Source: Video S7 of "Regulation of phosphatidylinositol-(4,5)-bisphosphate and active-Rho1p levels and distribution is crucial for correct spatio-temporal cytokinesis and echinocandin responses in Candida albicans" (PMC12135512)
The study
The authors use live-cell confocal imaging of budding C. albicans to examine the membrane lipid PI(4,5)P2 together with proteins of the cell-division machinery, in mutants lacking IRS4 or INP51 and in wild-type cells given the echinocandin drug caspofungin, which inhibits synthesis of cell wall glucan.

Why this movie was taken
It belongs to the drug-exposure part. Wild-type cells (SC5314 background) are in YPD medium with caspofungin at 4 times the MIC, on a heated microscope stage. Green is CaPHx2-CaGFP, a PH-domain reporter that binds PI(4,5)P2, a lipid of the plasma membrane. Red is CaMYO1-CaRFP, tagged Myo1p, the type II myosin heavy chain of the contractile ring. The file opens with a text title card; the cell images are a single view with both colours overlaid. The matching figure shows images 3 min apart; no clock or scale bar is visible in the frames supplied.

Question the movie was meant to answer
Where are Myo1p and PI(4,5)P2 in caspofungin-treated cells, and does either distribution change over time?

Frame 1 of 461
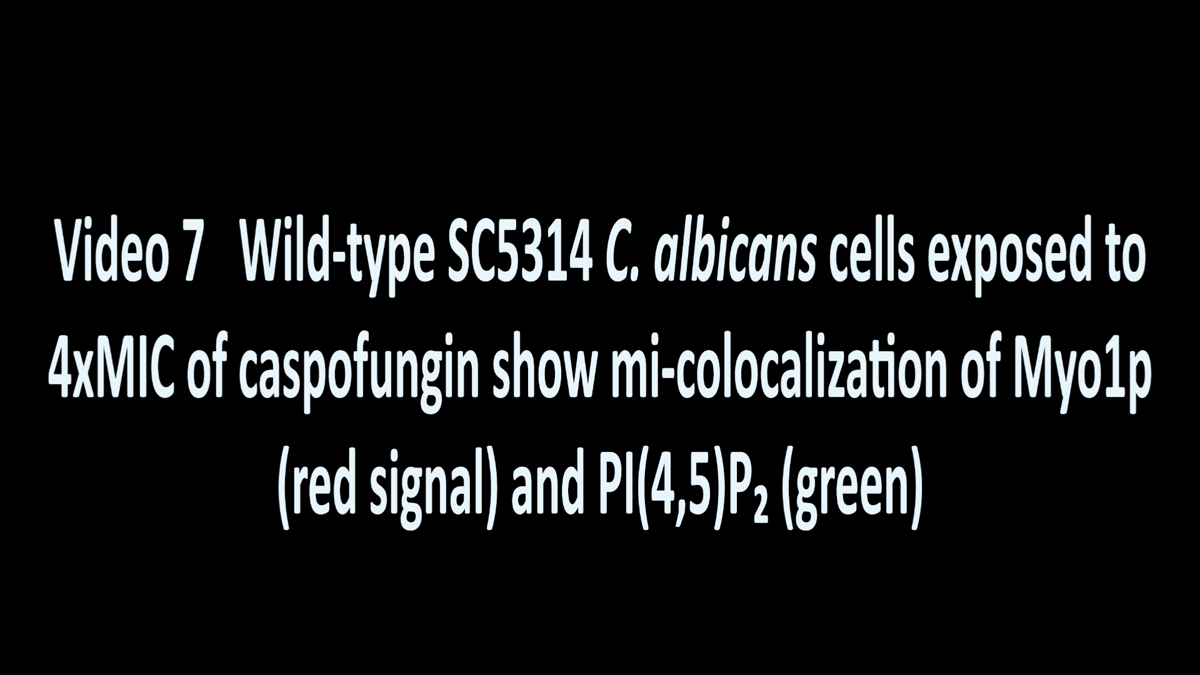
Budding Candida albicans divides by coupling a contractile ring to wall synthesis. Septins mark the mother-bud neck, and Myo1p, the type II myosin heavy chain, assembles there with actin. As the ring constricts, the plasma membrane furrows inward and chitin synthases lay down the primary septum behind it, with glucan-rich secondary septa following. Myo1p is not only a neck protein, though: in the study's movie of wild-type Myo1p (no drug named), growing buds also carry a compact focus at their tip, which gives way to signal at the neck when the cell divides. PI(4,5)P2 sits in the inner leaflet of the plasma membrane, where, from work in yeasts generally, it helps recruit septins, actin regulators and signalling proteins that respond to wall damage. Inp51, a 5-phosphatase, and its partner Irs4 normally keep its level in check; losing them raises PI(4,5)P2 and makes membrane patches (PMC12173370).

Caspofungin blocks β-1,3-glucan synthesis, so the wall weakens while the membrane beneath remains under turgor. The experiment asks whether wild-type cells under this stress keep PI(4,5)P2 spread along the membrane and Myo1p on its usual route between tip and neck, or whether either one moves to abnormal sites.

No cell is visible yet, so the state of the system is unknown. The title card announces "mi-colocalization", presumably mislocalized overlap of the two markers, but that is the authors' conclusion, to be tested against the coming frames.

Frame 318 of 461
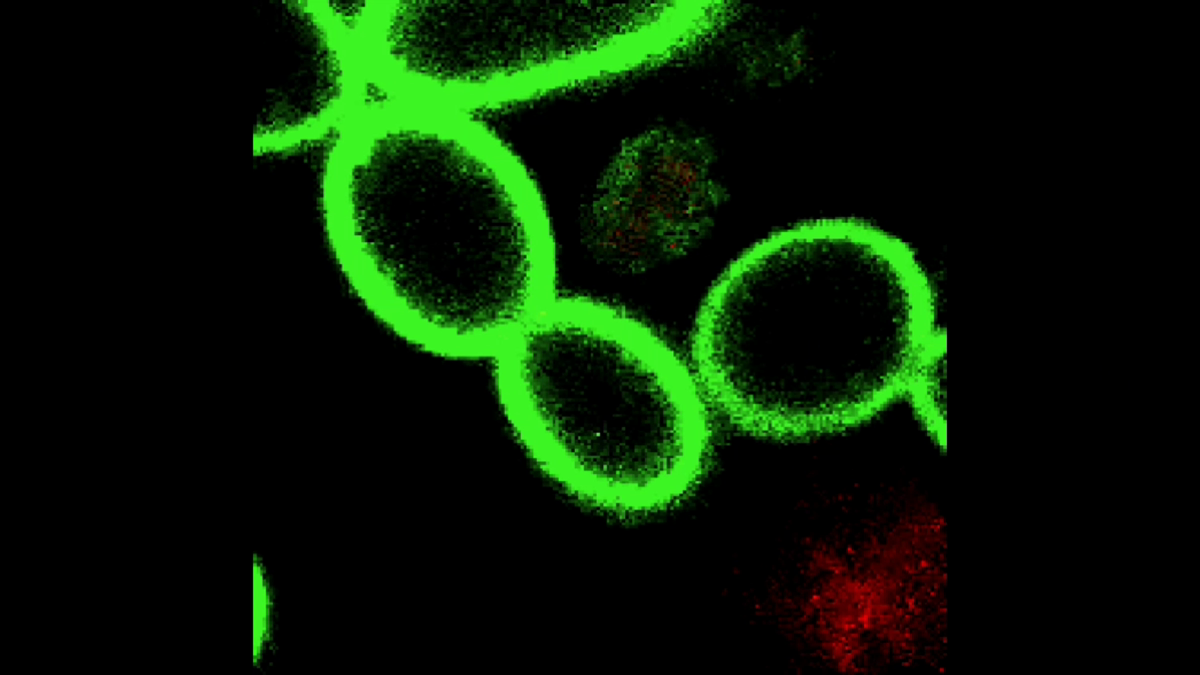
These cells still hold PI(4,5)P2 in the plasma membrane: the PH reporter outlines each one in an almost unbroken rim, with little in the cytoplasm. The membranes therefore look continuous under caspofungin. The rims are saturated, however, so local enrichment could be hidden. A small inward step on the upper cell of the central joined pair, near its neighbours, might be a lipid patch or infolding, or just overlapping membrane.

That pair is probably a mother and bud. The reporter runs across the junction between them, so the two may already be separated by membrane, unless the plane misses an open neck. Any Myo1p there is no stronger than background, and no contractile ring is evident. Stronger Myo1p-channel signal fills a diffuse body with no lipid rim, and a dim body nearby carries both signals. These could be dying cells with dispersed myosin, autofluorescence, or cells cut out of focus.

This first cell view cannot show redistribution over time.

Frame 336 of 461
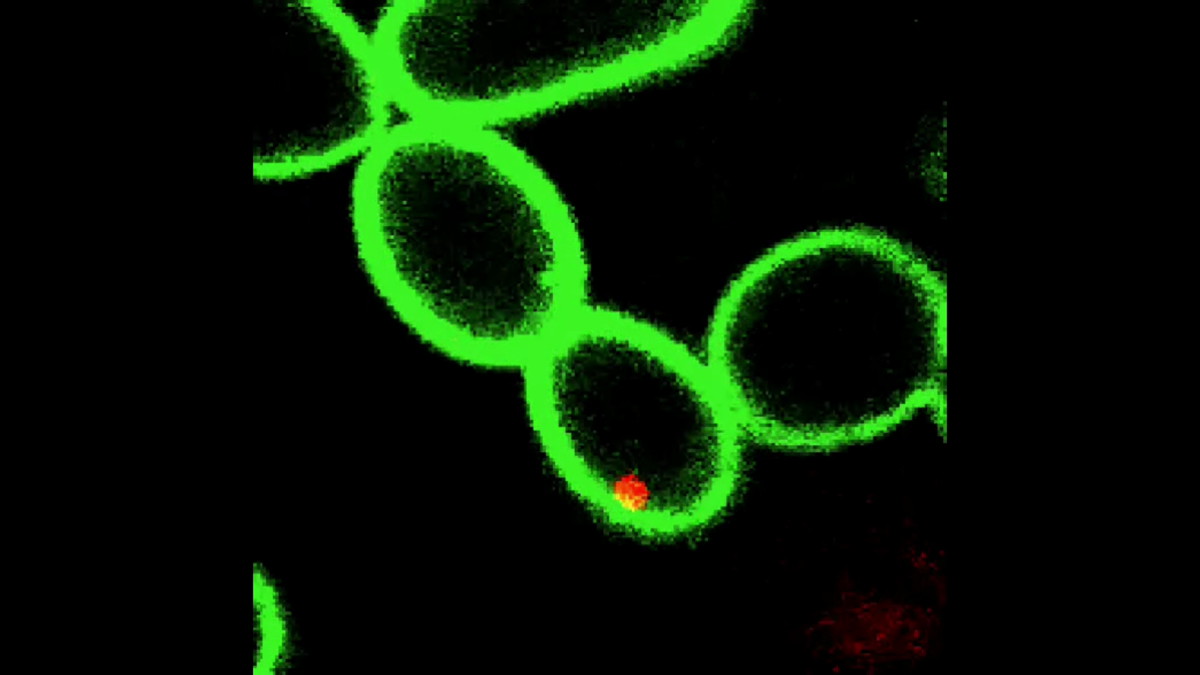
Myo1p now appears as a compact focus in the smaller cell of the joined pair, away from the junction where a division ring would be expected. About 6 min into the cell views, if images are 3 min apart, it shows at the cortex on one side of the distal pole, overlapping the PI(4,5)P2 rim, then on the other side of that pole, mostly inside the membrane but still touching it. One patch may have slid along the cortex, or one may have dispersed while another formed; focus drift could also expose different patches. The smaller cell is meanwhile lengthening at that pole, by about 5% since the first view, while the larger cell keeps its size, so it behaves as the growing daughter. The study's wild-type movie also shows a Myo1p focus at the tip of growing buds, so this position alone is not evidence of misplacement. The missing neck signal is the less usual part.

PI(4,5)P2 remains continuous around the cells. The earlier inward step on the larger cell was transient, and a small inward bump now lies near the junction, perhaps a brief lipid patch or infolding, without detectable Myo1p. The faint bodies fade or disappear, probably through drift or bleaching, so they say little about myosin.

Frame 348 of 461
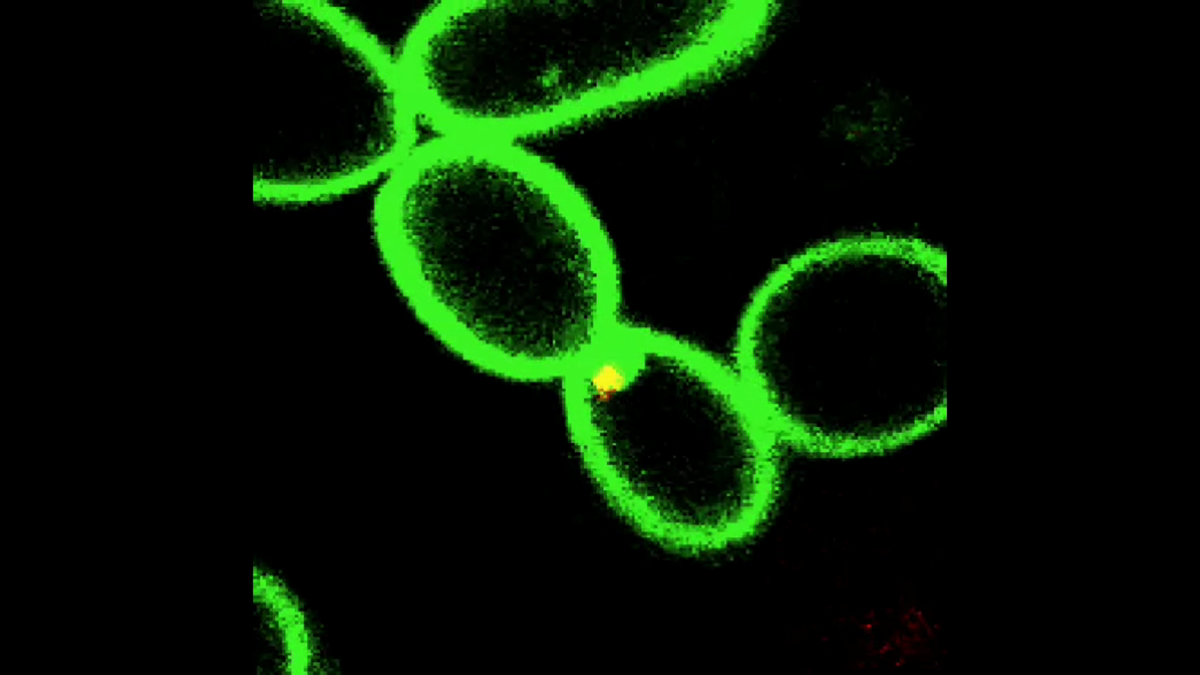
The smaller cell of the pair now holds its Myo1p and a new PI(4,5)P2 patch at one site, the first convincing redistribution of both markers together. The Myo1p focus leaves the distal end and next appears at the junction end, touching the membrane but mostly inside it. Only then does PI(4,5)P2 thicken there into a broad inward bulge that overlaps most of the focus. Visible myosin therefore precedes the visible lipid patch, though a saturated rim could hide earlier enrichment.

With no intermediate position seen, Myo1p may have travelled as a mobile cluster or disassembled and re-formed. The study's wild-type movie shows a similar switch, with the tip focus lost and a compact focus gained at the neck around division, so the route itself may be normal. There, however, neck signal is already present while the tip focus exists; here no neck signal came first and the focus sits off-centre. The bulge is the stronger sign of disturbance. It could be concentrated lipid or folded membrane: in earlier work caspofungin made septins accumulate at membrane sites shared with PI(4,5)P2 (PMC12173370), and the study's irs4 and inp51 mutants form lipid patches beside the division site during cytokinesis. A disturbed, septation-linked response is plausible. The larger cell's small bump disappears, so it was only transient.

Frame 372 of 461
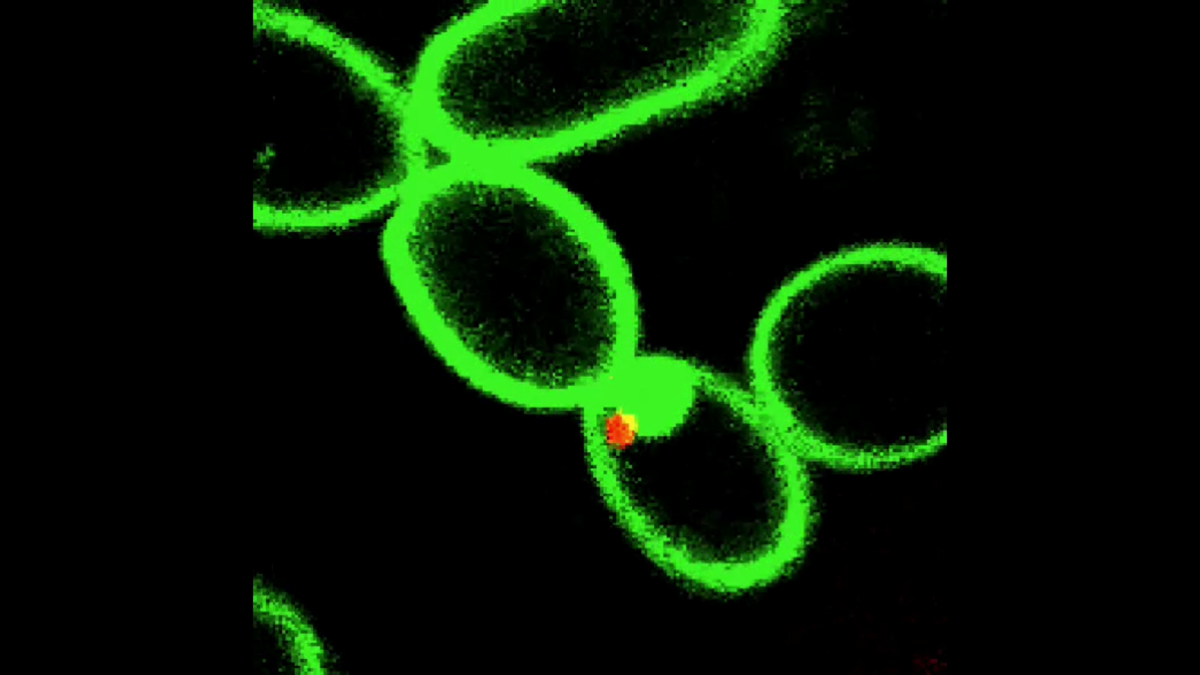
The smaller cell is building its junction-end PI(4,5)P2 patch into a large, rounded mass that pushes into the cytoplasm, so this is sustained growth and not another passing bump. The patch enlarges at the same site over about 12 min if successive images are 3 min apart. Its reporter fills the whole profile, which suggests piled or folded membrane rich in the lipid, though saturation could hide a core of wall material. The rest of that cell's rim thins further while its neighbours now change little, so the reporter may be gathering in the patch. The thinning began before the patch appeared, however, and the cell also lengthens by about 8%, so a spreading membrane or a shift of focus could contribute.

Myo1p stays as one compact focus that does not grow with the patch. Almost fully overlapping it at first, the focus shifts to the side cortex, then inward, and ends on the patch's flank with about a third of its area overlapping. Myo1p therefore seems tethered to the patch's edge and still mobile, with no ring or constriction visible. It may help start or anchor the ingrowth, but position alone cannot show that it drives it.

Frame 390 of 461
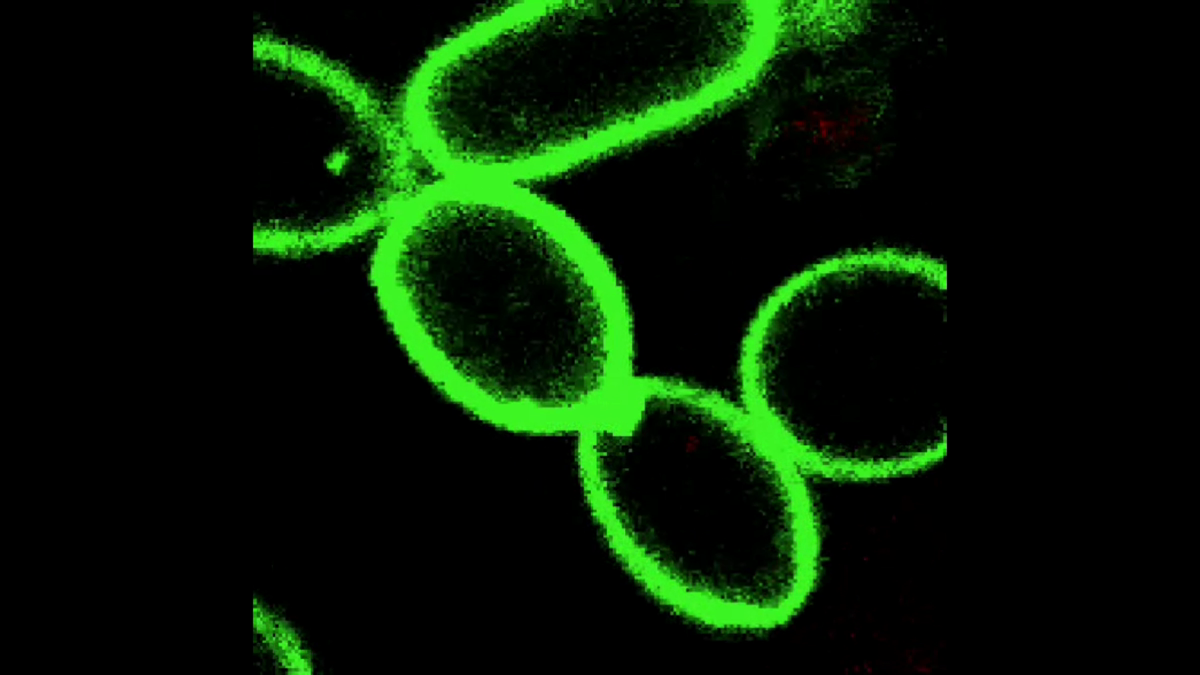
The smaller cell's junction-end PI(4,5)P2 ingrowth stops enlarging and then shrinks sharply, while Myo1p keeps moving and almost vanishes. Across about 9 min, if images are 3 min apart, the focus first dims as it shifts into the patch, then reappears brightly on the opposite flank, half overlapping the lipid. Finally, only a faint speck remains in the cytoplasm, apart from a much smaller bulge. Myo1p may have crossed or circled the patch, or disassembled and re-formed; it never resembles a constricting ring.

As the patch recedes, growth moves to the other end: the distal pole advances more than twice as fast as before, lengthening the cell by roughly a tenth in this interval, and the larger cell does not grow. Membrane held in the patch could be feeding that extension, but this is a guess.

Before shrinking, the patch shows a small reporter-poor core in two successive images, so my "piled membrane" reading needs tempering: membrane may instead wrap around trapped wall material or cytoplasm. Its loss could reflect retraction or lipid turnover, but the faint bodies outside the cells reappear, pointing to focus drift, so the patch and Myo1p may lie partly out of plane. A neighbouring cell also holds a small internal PI(4,5)P2 spot without visible Myo1p.

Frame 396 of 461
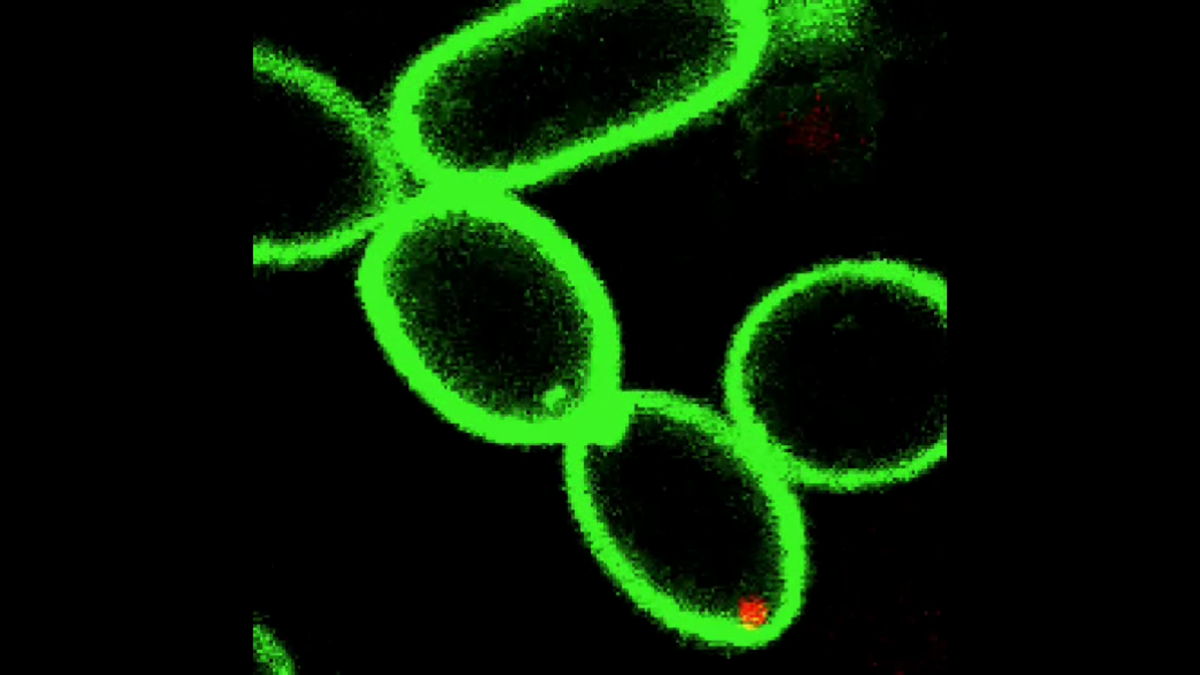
The smaller cell's Myo1p is again a bright, compact focus, but now at the distal pole, close to where it first appeared, lying just inside the membrane and touching it. The near-disappearance in the last image was therefore not lasting loss or bleaching of the protein. Crossing most of the cell in about 3 min, if images are 3 min apart, would be feasible for a mobile cluster, but so would disassembly and re-formation, or a second focus coming into the plane.

The PI(4,5)P2 bulge stays at the junction, little changed, with no detectable Myo1p, and the distal membrane shows no new thickening under the focus. The two markers have separated, so my earlier idea that Myo1p is tethered to the patch's edge now looks wrong, or at best true only temporarily.

The larger cell gains a small internal PI(4,5)P2 spot near the junction, without visible Myo1p, while the neighbour's spot disappears. Such spots are probably short-lived vesicles or the tips of infoldings crossing the plane.

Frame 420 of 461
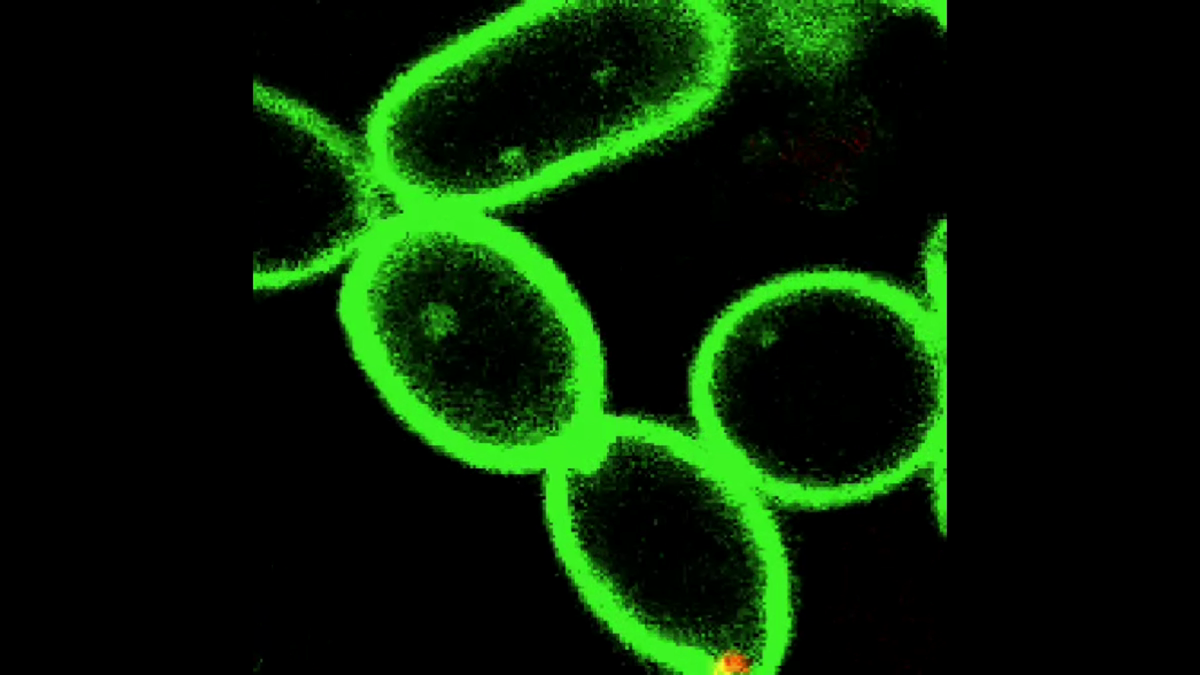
The smaller cell now keeps its Myo1p focus at the distal pole through four more images, about 12 min since the last view if they are 3 min apart. The focus moves out onto the PI(4,5)P2 rim, then dims and slips just inside it, then overlaps it again, so the two markers meet repeatedly but not constantly. This is the end where the cell is growing. The pole pushes outward until the cell is about 40% longer than in the first cell view, with the larger cell unchanged, and it narrows to a point with a shallow shoulder beside the focus. Growth was already quick before Myo1p arrived, so the myosin did not start it. The point could be polarized extension of the daughter or the start of its next bud, and the study's wild-type movie also places a Myo1p focus at growing bud tips, which weakens my earlier talk of misplaced assembly. No Myo1p band spans the base, though, and the apex is passing out of the field, so a bud cannot be confirmed.

The junction's PI(4,5)P2 bulge persists without Myo1p, so it does not need visible myosin to last. Small internal PI(4,5)P2 spots change position in the larger cell and show up in the round neighbour and the elongated cell, all without Myo1p; they are probably mobile vesicles or infolding tips, though focus changes could expose them.

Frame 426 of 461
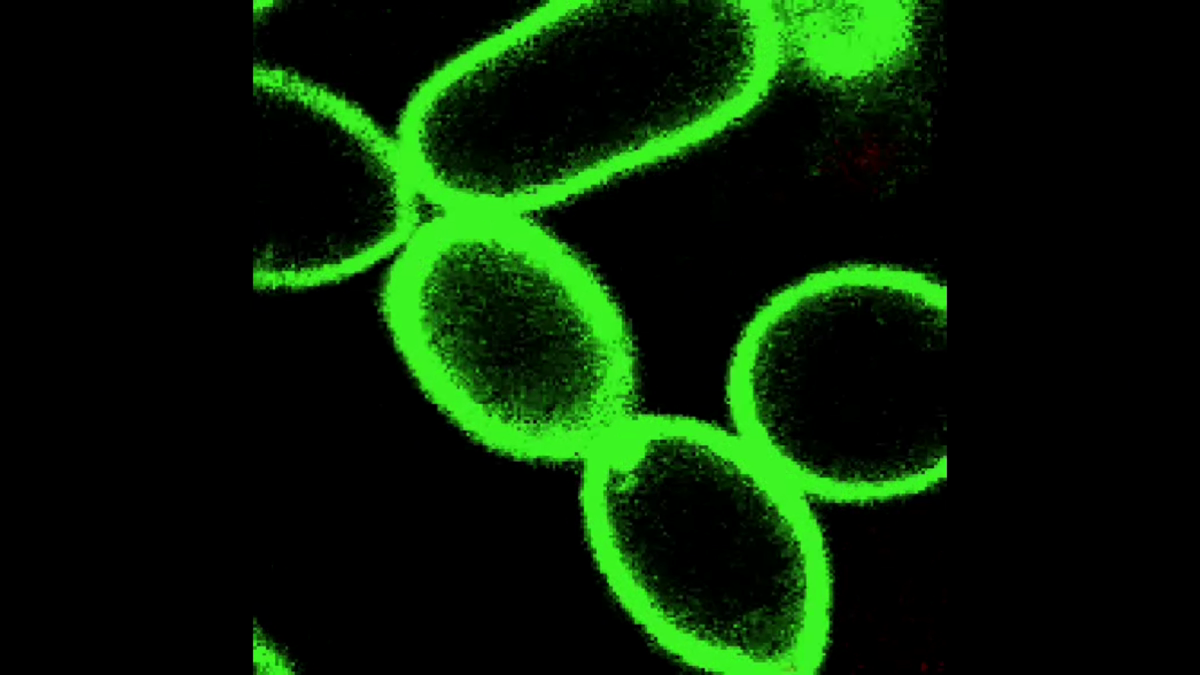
The smaller cell's Myo1p focus is no longer detectable at the distal pole, ending its stay there of about 12 min if images are 3 min apart. Its last site, at the membrane shoulder, is still just in view, so the focus has dispersed, moved on toward the apex or left the focal plane. Earlier it vanished and then returned, so this need not be permanent. PI(4,5)P2 now runs as a thick, continuous rim across that site, with a faint haze inside. Neither a bud neck nor a Myo1p band is resolved, but the growing apex itself now lies beyond the field, so this does not count against bud emergence.

The junction's PI(4,5)P2 bulge persists, with a small new spot at its inner edge, perhaps an infolding tip or a vesicle, again without Myo1p. Internal spots in the larger cell and its neighbours disappear, and the larger cell's rim becomes patchier beside the junction. A body outside the cells brightens sharply, so focus drift may explain several of these changes.

